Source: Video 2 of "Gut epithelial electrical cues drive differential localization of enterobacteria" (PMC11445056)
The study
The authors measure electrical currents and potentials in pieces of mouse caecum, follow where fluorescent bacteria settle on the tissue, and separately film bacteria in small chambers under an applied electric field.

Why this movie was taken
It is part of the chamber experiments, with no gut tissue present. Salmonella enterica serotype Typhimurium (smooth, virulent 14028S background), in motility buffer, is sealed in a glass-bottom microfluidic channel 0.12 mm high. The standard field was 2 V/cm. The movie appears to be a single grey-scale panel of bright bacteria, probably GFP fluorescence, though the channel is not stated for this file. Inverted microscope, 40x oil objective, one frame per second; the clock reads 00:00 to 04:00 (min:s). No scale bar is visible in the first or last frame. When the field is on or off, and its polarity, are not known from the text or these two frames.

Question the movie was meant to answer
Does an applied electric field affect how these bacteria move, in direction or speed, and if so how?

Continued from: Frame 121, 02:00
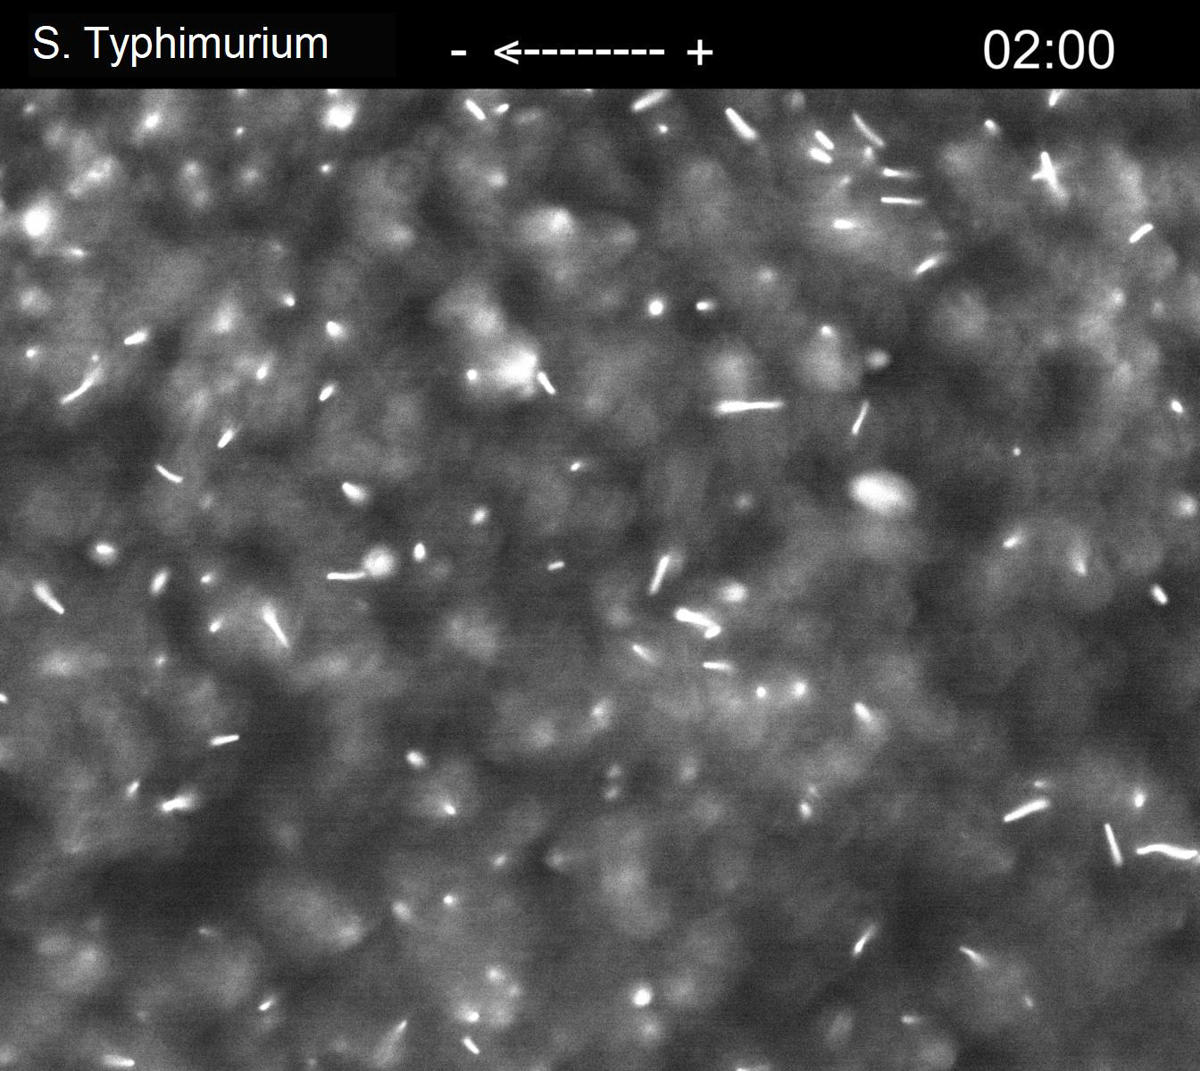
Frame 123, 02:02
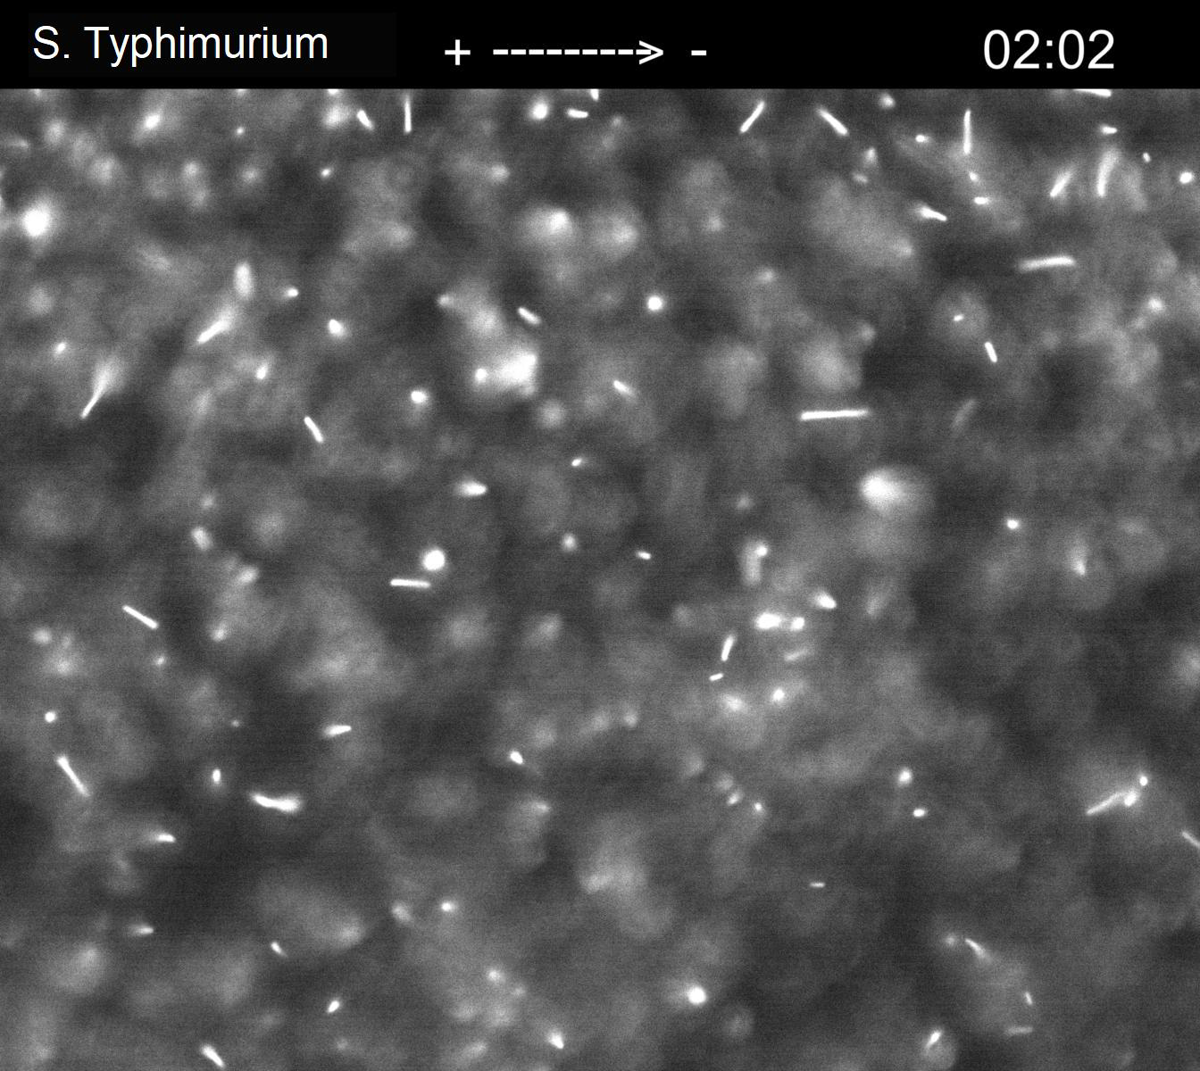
Reversing the field reverses the drift: *Salmonella* is now carried toward the new negative side, so the field, rather than a steady leak or pressure flow, is driving it. The arrow has flipped by 02:01, and by 02:02 the round body has retraced its path by about 1.5 rod lengths. A long rod near mid-field, a second compact body lower down and steeply tilted rods move the same way. The halt at 02:00 was therefore probably the turnover itself, not a pause.

Many rods reverse without turning around; steep ones slide sideways, keeping roughly the same tilt. That fits electro-osmotic flow, which changes direction with the field almost immediately. Negatively charged cells pulled directly would go the other way.

Several rods again outpace the compact bodies, by varying amounts, so depth or swimming may add to the flow. Firmly anchored cells stay put, while the oval clump's hazy part now extends toward the new negative side, perhaps a loosely held portion pulled downstream.

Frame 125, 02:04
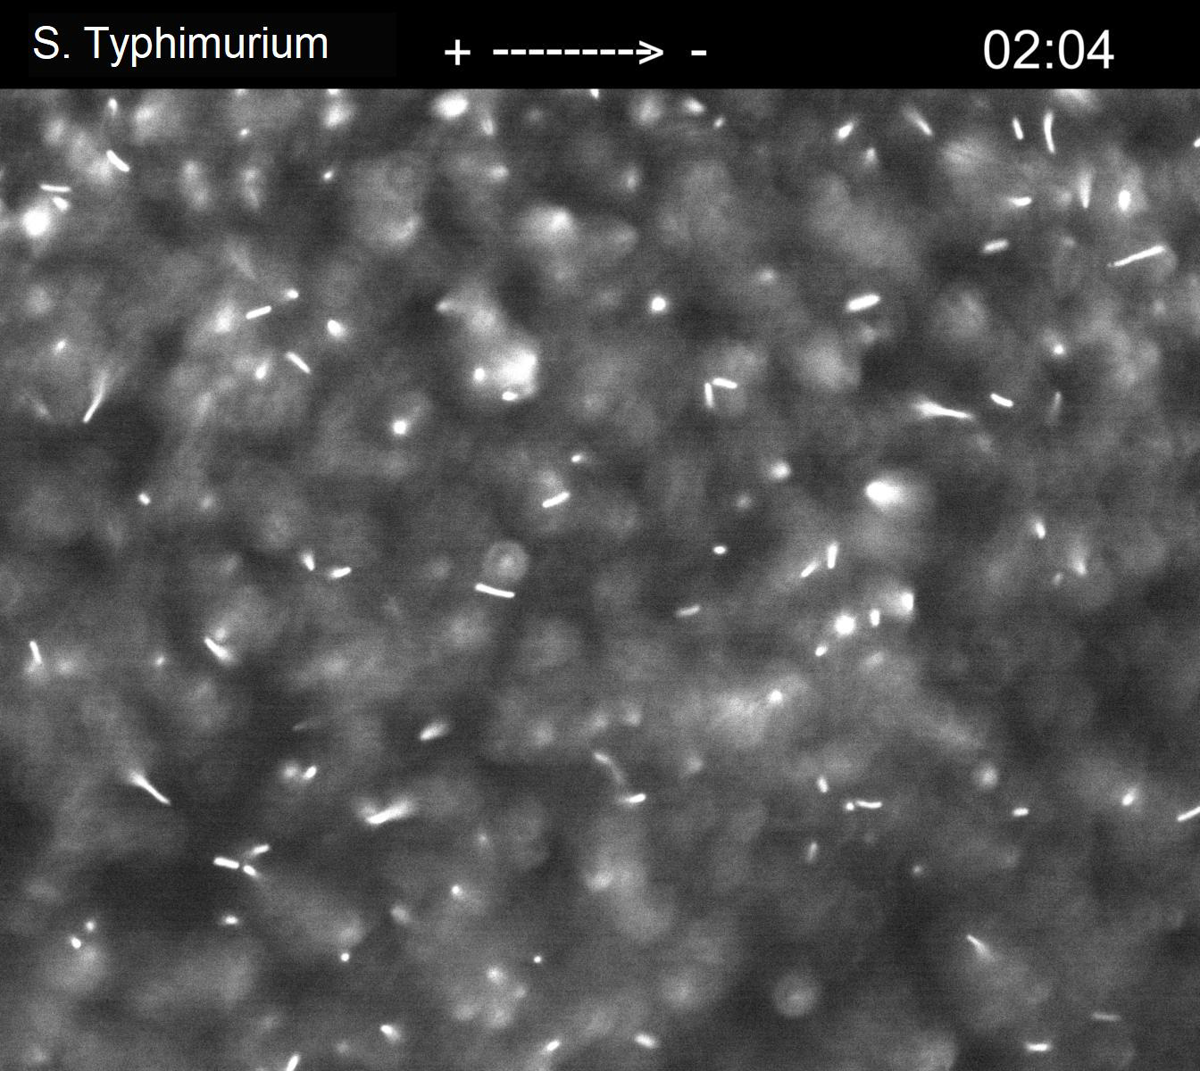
*Salmonella* keeps drifting toward the new negative side, and this sustained movement strengthens the case for a field-driven reversal over a brief recoil. Most in-focus rods advance about one and a half rod lengths each second. A steep rod near the top slides sideways with its tilt almost unchanged, and a compact pair near mid-field travels together while holding its spacing. Other drifting rods swing one way and back, probably through swimming, tumbling or local shear. As before the reversal, more rods lie near the field axis than chance would give, but many remain oblique or steep.

The two compact bodies speed up in the second half of the interval and now match or exceed many rods, so the rods' earlier lead over them was not a lasting swimming advantage. Both also blur into rings while anchored cells beside them stay sharp, so they have probably changed depth, perhaps entering faster fluid. That would suit a flow that varies with depth, though flow speed at different depths is not measured here. The partial alignment keeps its axis when the field flips, so it does not show which way cells are heading; field-directed swimming remains unproven.

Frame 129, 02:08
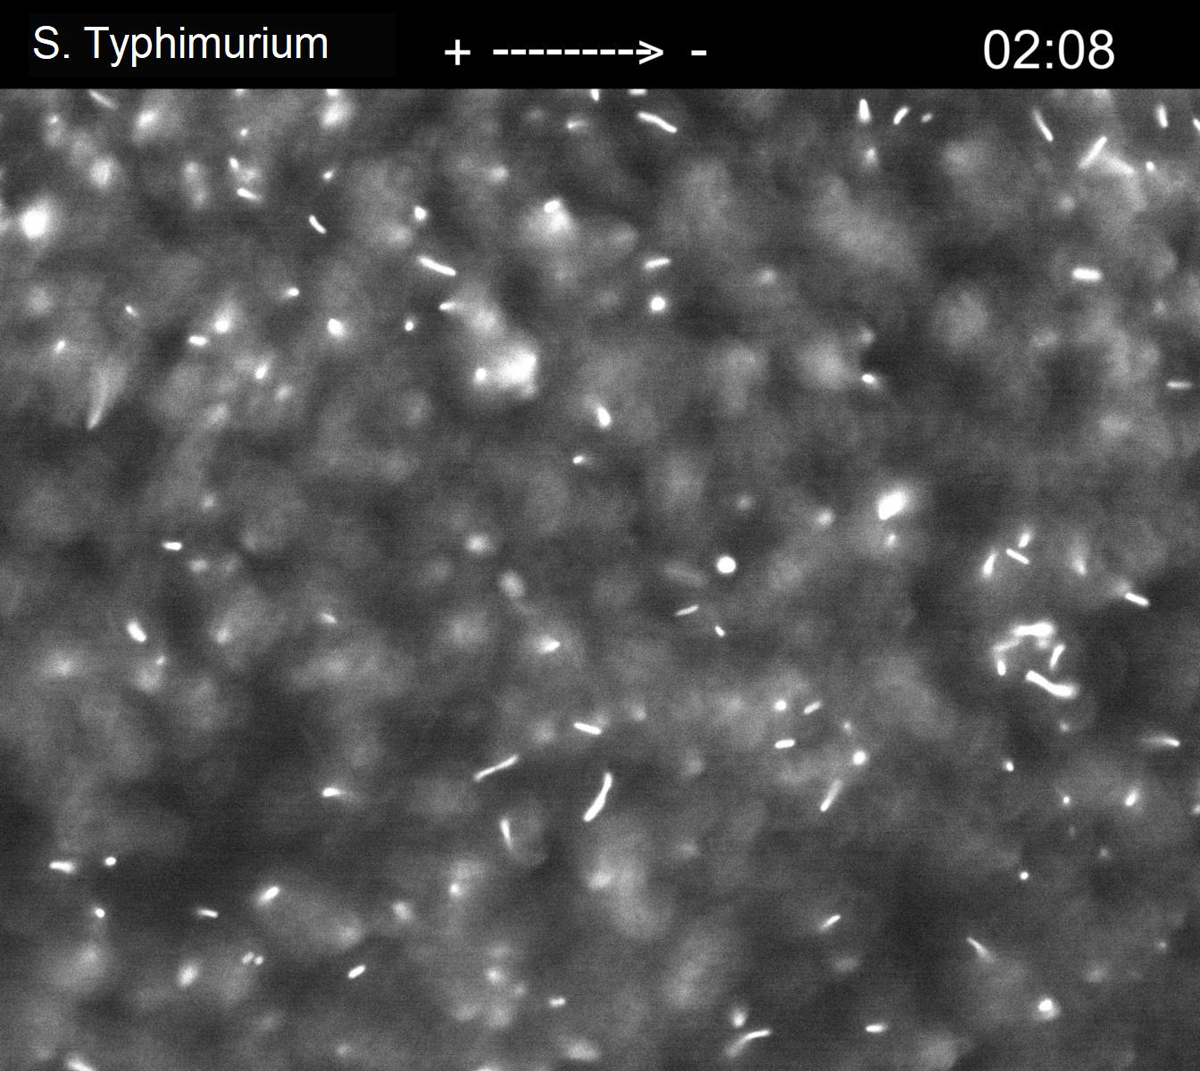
*Salmonella* is still being carried toward the negative side, and a rod and a round body now travel at nearly the same speed, as expected if moving fluid carries both. A long rod low in the field turns steeper by 02:05, then slides obliquely with little further turning. It covers roughly one and a half rod lengths per second, as does the round body near mid-field. A small attached rod that the body passes stays put.

Both round bodies return to sharp focus without clearly slowing, which weakens my 02:04 suggestion that a change of depth made them faster.

Toward the negative side, several cells travel as a loose group. A long, bending cell moves faster than a bright neighbour, reaching it by 02:07, and by 02:08 the cells form an open ring. Swimming or local shear may have brought them together, or they may be loosely linked. Rods elsewhere keep mixed angles, so drift remains clearer than steering.

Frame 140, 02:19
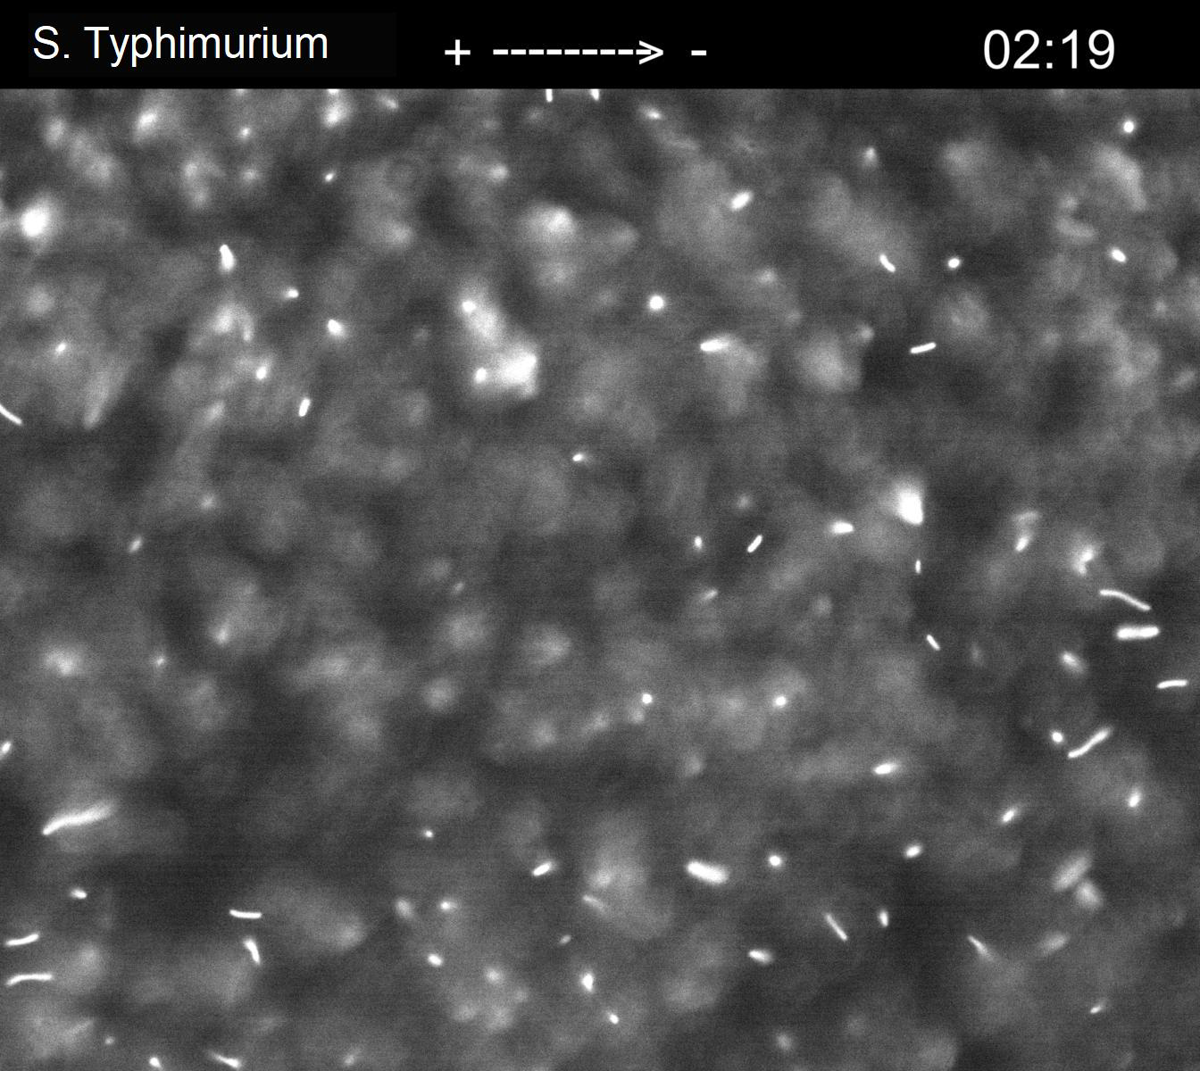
*Salmonella* stays in a sustained drift toward the negative side, and being carried by the field still explains this better than turning toward an electrode. The round body crosses the rest of that half of the field by 02:17 at about one and a half rod lengths per second. A tilted rod beside it nearly keeps its spacing until 02:15, then falls behind as the body pulls ahead, so being a rod confers no consistent speed advantage.

Rotation and drift are largely independent. A long rod low in the field swings from steep, through the opposite tilt, to nearly parallel with the field by 02:17, while advancing throughout. Another apparently changes tilt twice without changing its direction of travel. Swimming, tumbling or local shear could turn them; at 02:19 rods still lie at mixed angles, with only a modest excess near the field axis.

The open ring loosens by 02:10 and its cells spread as they leave, weakening my suggestion that they were linked. The oval clump stays attached but reorients, its bright part now lying slightly downstream, consistent with a flexible tether.

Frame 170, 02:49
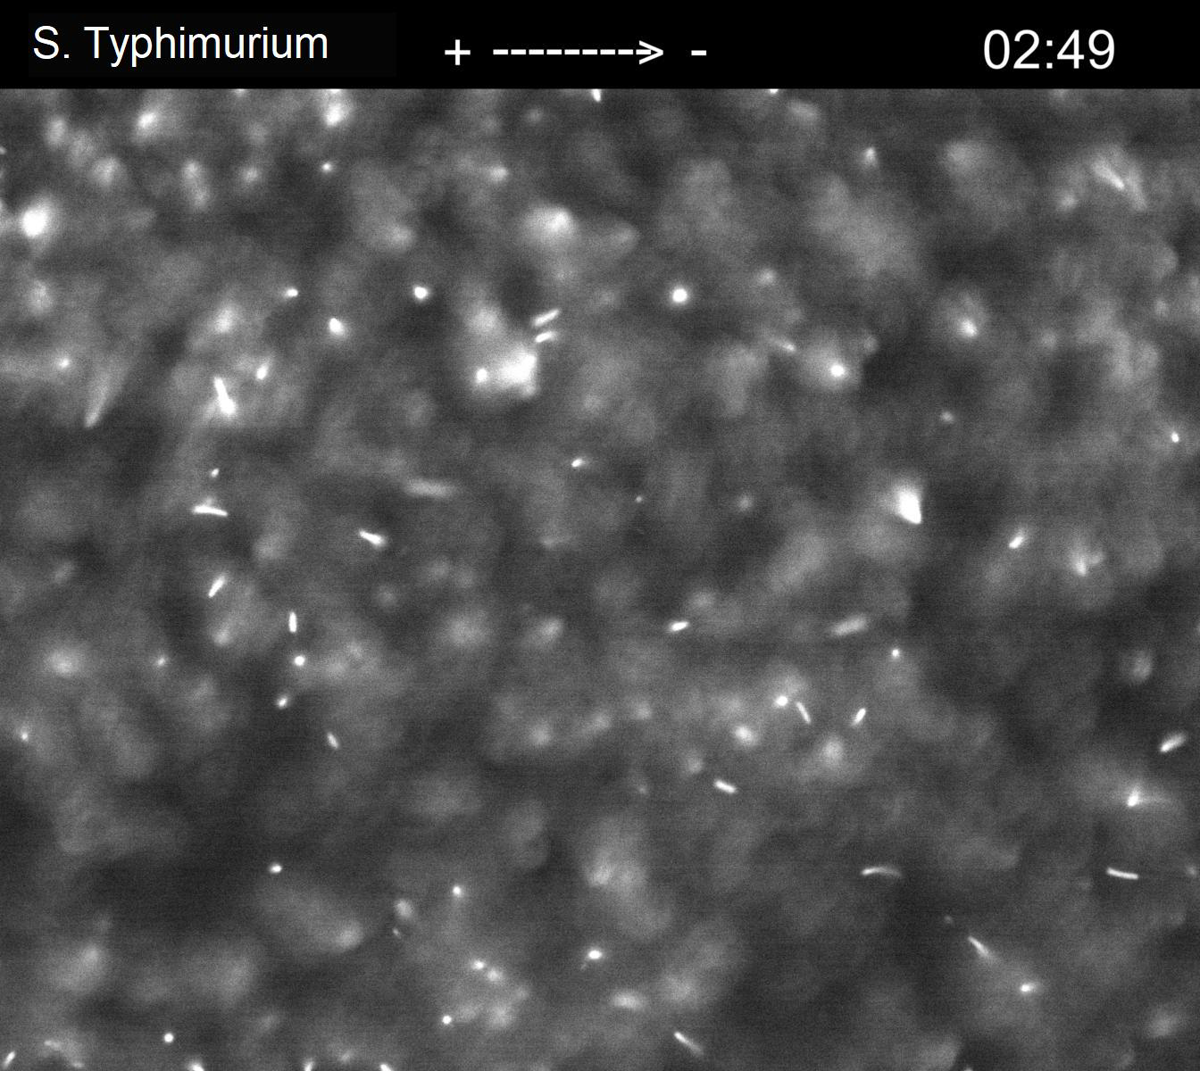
*Salmonella* is still being carried toward the negative side, and one unusually long cell, possibly undivided, shows the pace is almost constant. Followed by its length, it crosses nearly the whole field between 02:19 and 02:44 at roughly 1.3 ordinary rod lengths per second. It blurs and refocuses, and becomes steeper to the field, yet keeps advancing. Late on, it passes an attached cell that stays put.

Vigorous *Salmonella* typically swims about ten body lengths per second, so this pace suits transport better: electro-osmotic flow at 2 V/cm usually reaches several µm/s. The cells I have followed may therefore be mostly weak swimmers or non-swimmers, since fast ones are lost between frames; any steering of active swimmers could be missed.

Sharp rods do not accumulate toward the negative side and remain at mixed angles. One round attached body shifts slightly downstream between 02:24 and 02:29, then holds, as if a loose attachment slipped and caught again.

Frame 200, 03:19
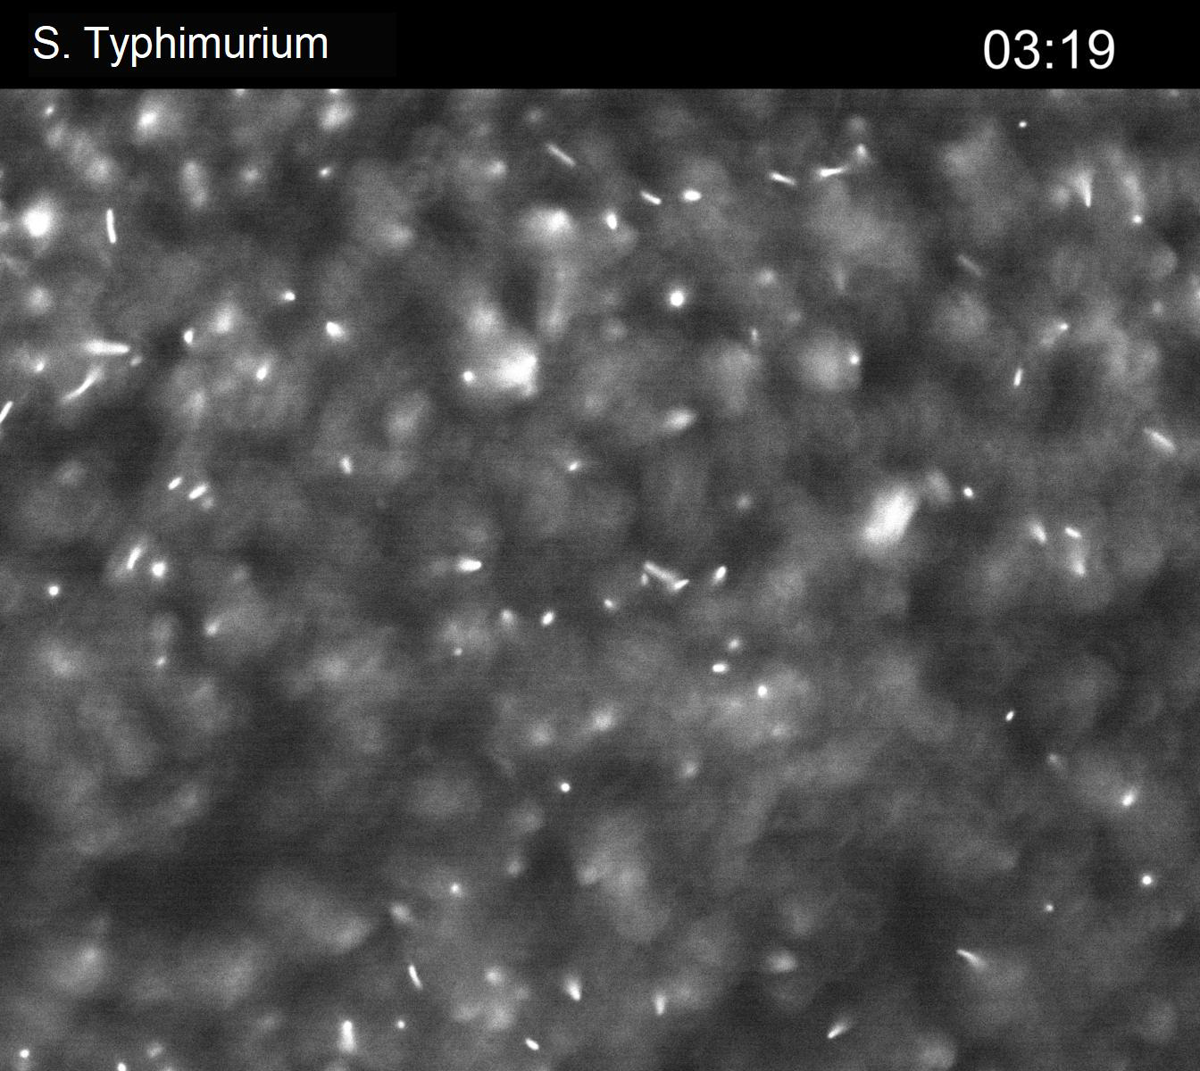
Switching the field off at 03:01 stops the shared drift of *Salmonella* within about a second. Cells that had covered roughly one and a half rod lengths each second now mostly jiggle by a fraction of one, as before the field came on. What seem to be the same two rods near mid-field shift by less than a rod length between 03:14 and 03:19. So prompt an off-response, after the earlier reversal, shows that the cells are carried only as long as the field lasts; electro-osmotic flow and direct electrical pull would both stop this fast.

Held cells relax as the drive ends. A small attached body near mid-field slips about half a rod length back toward the former positive side by 03:09 and stays there, and the oval clump eases back slightly by 03:04, then broadens and tilts by 03:14. Both fit flexible tethers losing their downstream pull.

A few rods still move several rod lengths between views, so some swimming probably continues. The partial alignment along the field fades over the next ten seconds or so, leaving rods pointing in mixed directions. They do not crowd the former negative side, though brief steering of fast swimmers remains untested.

